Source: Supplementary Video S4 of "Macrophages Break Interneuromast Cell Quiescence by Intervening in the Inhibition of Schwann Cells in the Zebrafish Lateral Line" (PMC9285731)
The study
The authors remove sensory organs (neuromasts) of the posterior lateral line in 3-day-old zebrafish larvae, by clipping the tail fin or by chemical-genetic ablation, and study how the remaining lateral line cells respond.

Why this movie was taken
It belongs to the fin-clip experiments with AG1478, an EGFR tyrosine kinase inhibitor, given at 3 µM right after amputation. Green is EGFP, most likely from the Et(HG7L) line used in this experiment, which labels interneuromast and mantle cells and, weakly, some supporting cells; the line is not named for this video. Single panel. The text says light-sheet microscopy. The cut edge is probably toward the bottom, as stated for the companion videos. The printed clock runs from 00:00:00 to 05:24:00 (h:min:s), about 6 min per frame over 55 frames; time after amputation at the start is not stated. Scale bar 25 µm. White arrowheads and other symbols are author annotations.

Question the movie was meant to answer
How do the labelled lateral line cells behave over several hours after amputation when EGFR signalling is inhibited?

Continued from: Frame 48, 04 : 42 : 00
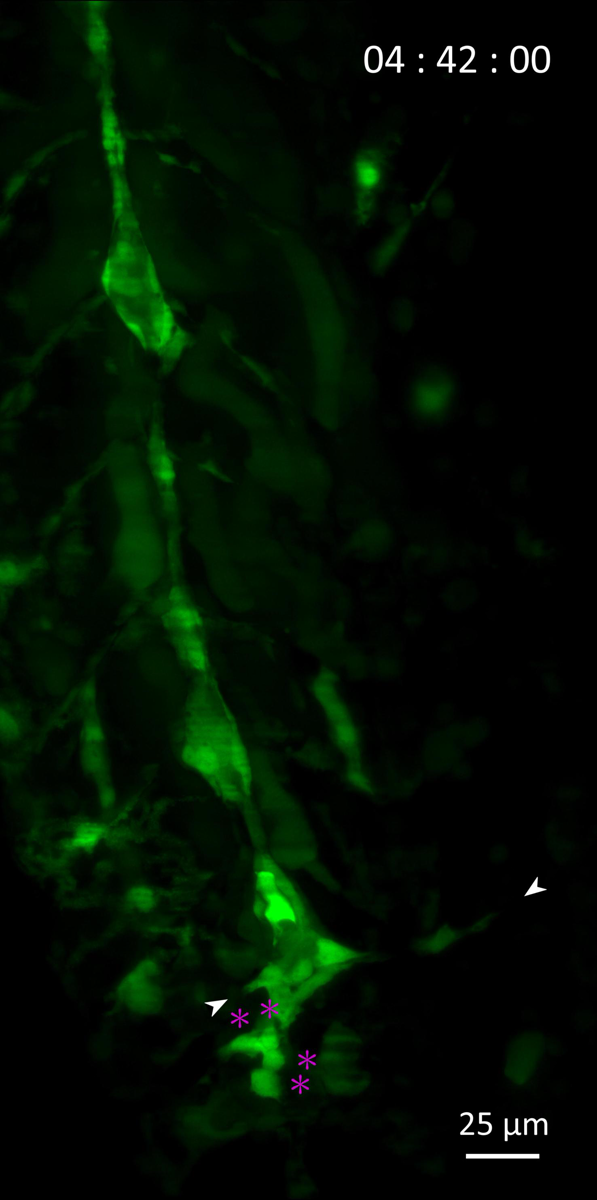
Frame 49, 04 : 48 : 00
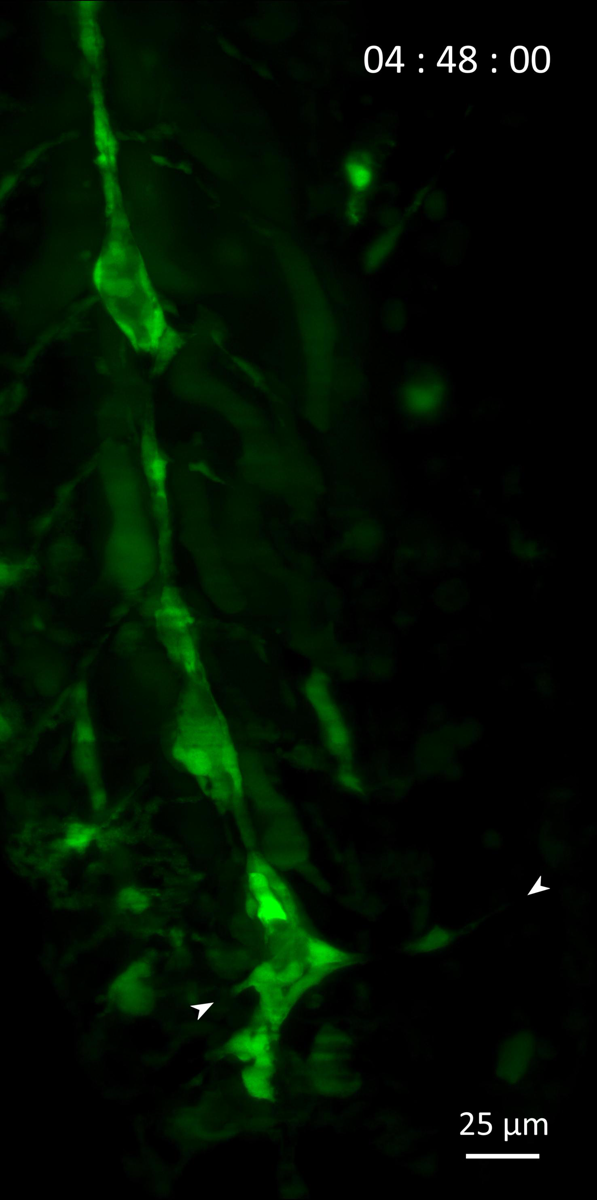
The newly divided leading cells are settling back into the terminal group. The daughters now broaden against one another, and the waist linking them to the cells above fills in by a few micrometres. The outer upper daughter keeps the outward point it had regained but becomes thicker, while the lower sisters blend into a more continuous mass. This is probably post-mitotic respreading and rebuilding of adhesion, although changed overlap or focus could contribute. The authors' division asterisks are gone, and no new rounding cell is evident.

Protrusion at the other sites hardly changes. The short hooked spike on the flank and the pointed base of the longest process persist once tissue drift is allowed for, and the outer spindle remains apart from that base by a dark gap. The upper gap in the chain also stays open. Under AG1478, the terminal group retains its new cells and short extensions without clear collective advance.

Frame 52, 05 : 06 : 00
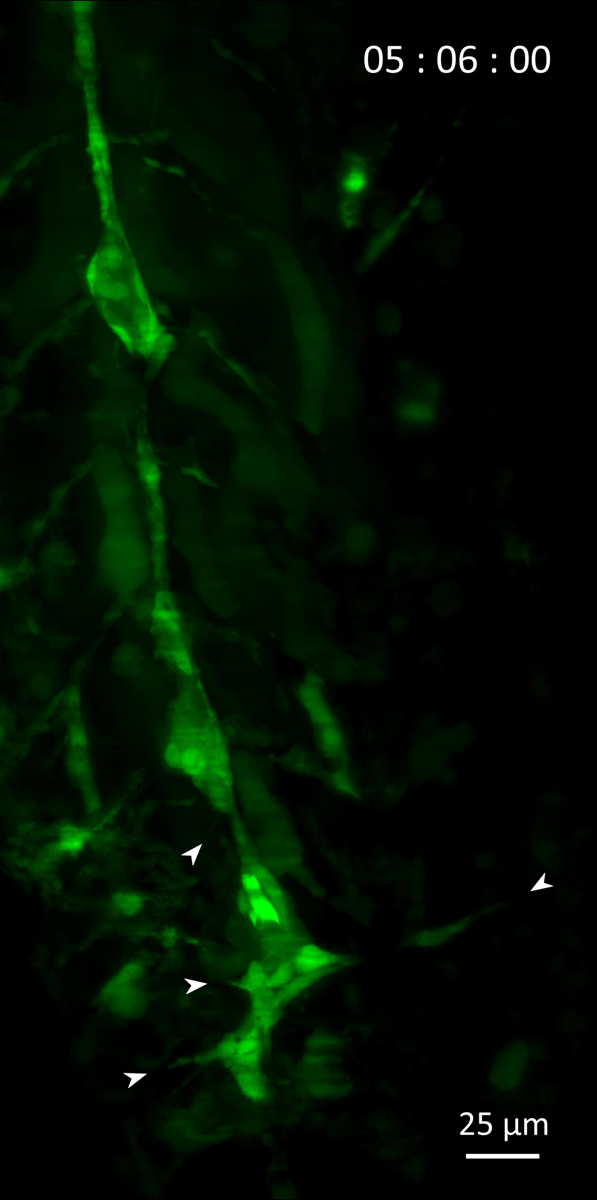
The terminal group's newly divided cells are regrowing the protrusions lost at mitosis. The outward point on the distal flank, probably the outer upper daughter's, lengthens steadily from under 10 µm to about 20 µm by 5:06, and the authors now mark it. A second, thinner process runs just below it, joining the group by 5:00 along the line of the streak that had lain detached there since division. The growing process extends from about where the mother cell had its lateral process. This daughter may inherit polarity or adhesion sites, follow a remnant of the old process, or respond to a persistent tissue cue. Either way, rounding suppressed probing only temporarily under AG1478.

Elsewhere protrusion is less sustained. The hooked spike lengthens with a knobbed tip at 4:54, then becomes a short, fine point. The lower swollen body puts out fine fingers from its base by 4:54, but only a faint trace remains by 5:06. In the upper gap, a beaded thread, much fainter than the earlier strand, spans toward the upper swollen body by 5:06, so the middle stretch may be reaching across again.

The outer spindle slims, still separated from the pointed base by a dark gap, so it may be another cell. No new division is evident, and the terminal bodies still do not advance.

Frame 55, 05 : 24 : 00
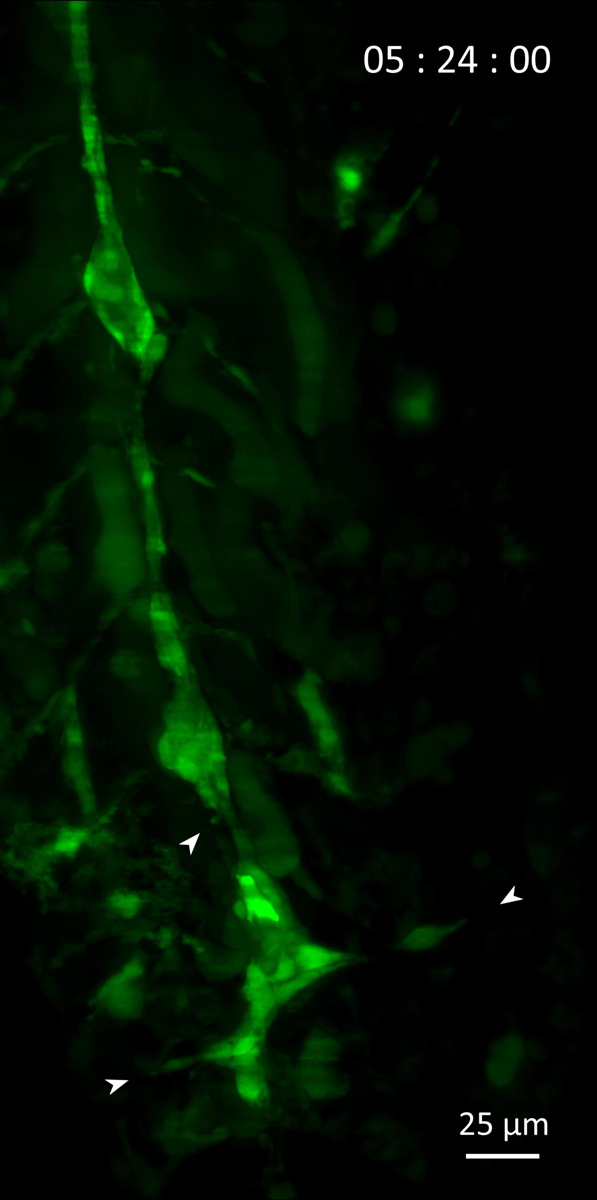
The terminal group ends the movie still probing under AG1478, but its protrusions are kept selectively. The probable daughter's process on the distal flank lasts: it reaches about 20 µm and, after looking beaded through 5:18, becomes a thicker, more continuous strand by 5:24. Cytoplasm has probably filled it, perhaps with firmer adhesion. The thinner process below it breaks up, leaving only a speck by 5:24, and the spike higher on the same flank has withdrawn by 5:12, leaving a blunt edge. The lower swollen body again puts out short fingers by 5:12, which gather into a small lobe and shrink to a fine, broken-looking tip.

The outer spindle stays roughly 20–25 µm long and detached from the pointed base facing it. This fits a separate cell, though a thin, unseen bridge remains possible. In the upper gap a beaded thread is again visible, far weaker than the strand that crossed it near 2:54.

No new split appears, and the distal end does not advance: the long distal process lost before mitosis has not been rebuilt. Over 5.4 hours, the chain has divided repeatedly and probed without clear collective migration; only an untreated comparison could tie that to EGFR inhibition.

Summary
Interneuromast cells form the thin chain linking lateral line neuromasts. Other work shows that ErbB signals in nerve-associated Schwann cells normally restrain their proliferation [PMC3957165]. Under AG1478 after fin clipping, these probable interneuromast cells divided repeatedly. Upper-chain cells split by 0:48 and 0:54, a terminal cell by 1:06 after about 48 min of rounding, and a flank cell by 1:24. After a lull around 2:00, two more divisions followed at 3:12–3:18. In the terminal group, the brightest cell split by 3:54 and both leading cells by 4:30, making nine resolved divisions, plus two known mainly from the authors' marks. Daughters usually stretched or respread within 10–30 min.

The chain started with two gaps. A thread from the lower swollen body reached the terminal group by about 1:24–1:36 and later became a broad strand. The upper gap was bridged around 2:00, strongly by 2:54, but that link had faded again by 4:36, leaving at most a faint beaded thread.

Cells also extended and withdrew processes throughout. The leading cells lost theirs before mitosis (3:30–4:24), and a probable daughter regrew one of about 20 µm by 5:24. The terminal bodies made no clear distal advance, and no neuromast rosette was evident.

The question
The movie answers the descriptive question partly. With EGFR/ErbB signalling presumably inhibited, the labelled cells divide along the chain, partly reconnect it and keep probing, but do not clearly migrate toward the presumed cut edge. Division is clearest at 0:48–0:54, 1:06, 3:12–3:18, 3:54 and 4:30. Reconnection shows at 1:24–2:54 and its partial loss at 4:30–4:42. Protrusive turnover shows at 1:54–2:12 and 4:06–5:24, and the terminal group's lack of advance shows in comparing 0:00, 3:06 and 5:24. The movie cannot show that the inhibitor caused this. It has no untreated or unclipped comparison, no readout of kinase inhibition, one animal, and an unknown starting time. The timing matters: in intact larvae, AG1478 raised interneuromast proliferation only after 14–24 h, and adding it at 72 h of age or later did not significantly raise neuromast number [PMC3957165]. If imaging began soon after clipping, injury would be at least as likely a trigger. Migration or neuromast formation could also occur later.

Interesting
1. A probable daughter rebuilds a process where its mother's had been (4:12–5:24), beside a faint streak that may be a remnant of it. Polarity or adhesion memory may survive mitosis, or an external cue may persist. The regrowth is clear, the lineage moderately sure. Membrane, nuclear and F-actin reporters, with local ablation of the surroundings, could separate these.

2. The upper gap is bridged by about 2:00–2:54 and opens again by 4:36. Repair of the chain may be reversible until adhesion matures, or EGFP may simply fill and leave a permanent thin link. The brightness change is clear, the mechanism speculative. A membrane marker with an adhesion reporter such as E-cadherin, with and without AG1478, would tell.

3. The upper swollen body has a dimmer core with a brighter rim (0:00, 5:24) and cells divide at its edge, so it is probably a small cluster. It could be an early intercalary neuromast or a small existing one, with mantle-like cells around weakly labelled ones, though a large nucleus or vacuole is possible. Confidence is low. Nuclear labelling, Sox2 or Atoh1a reporters and imaging for days would tell.

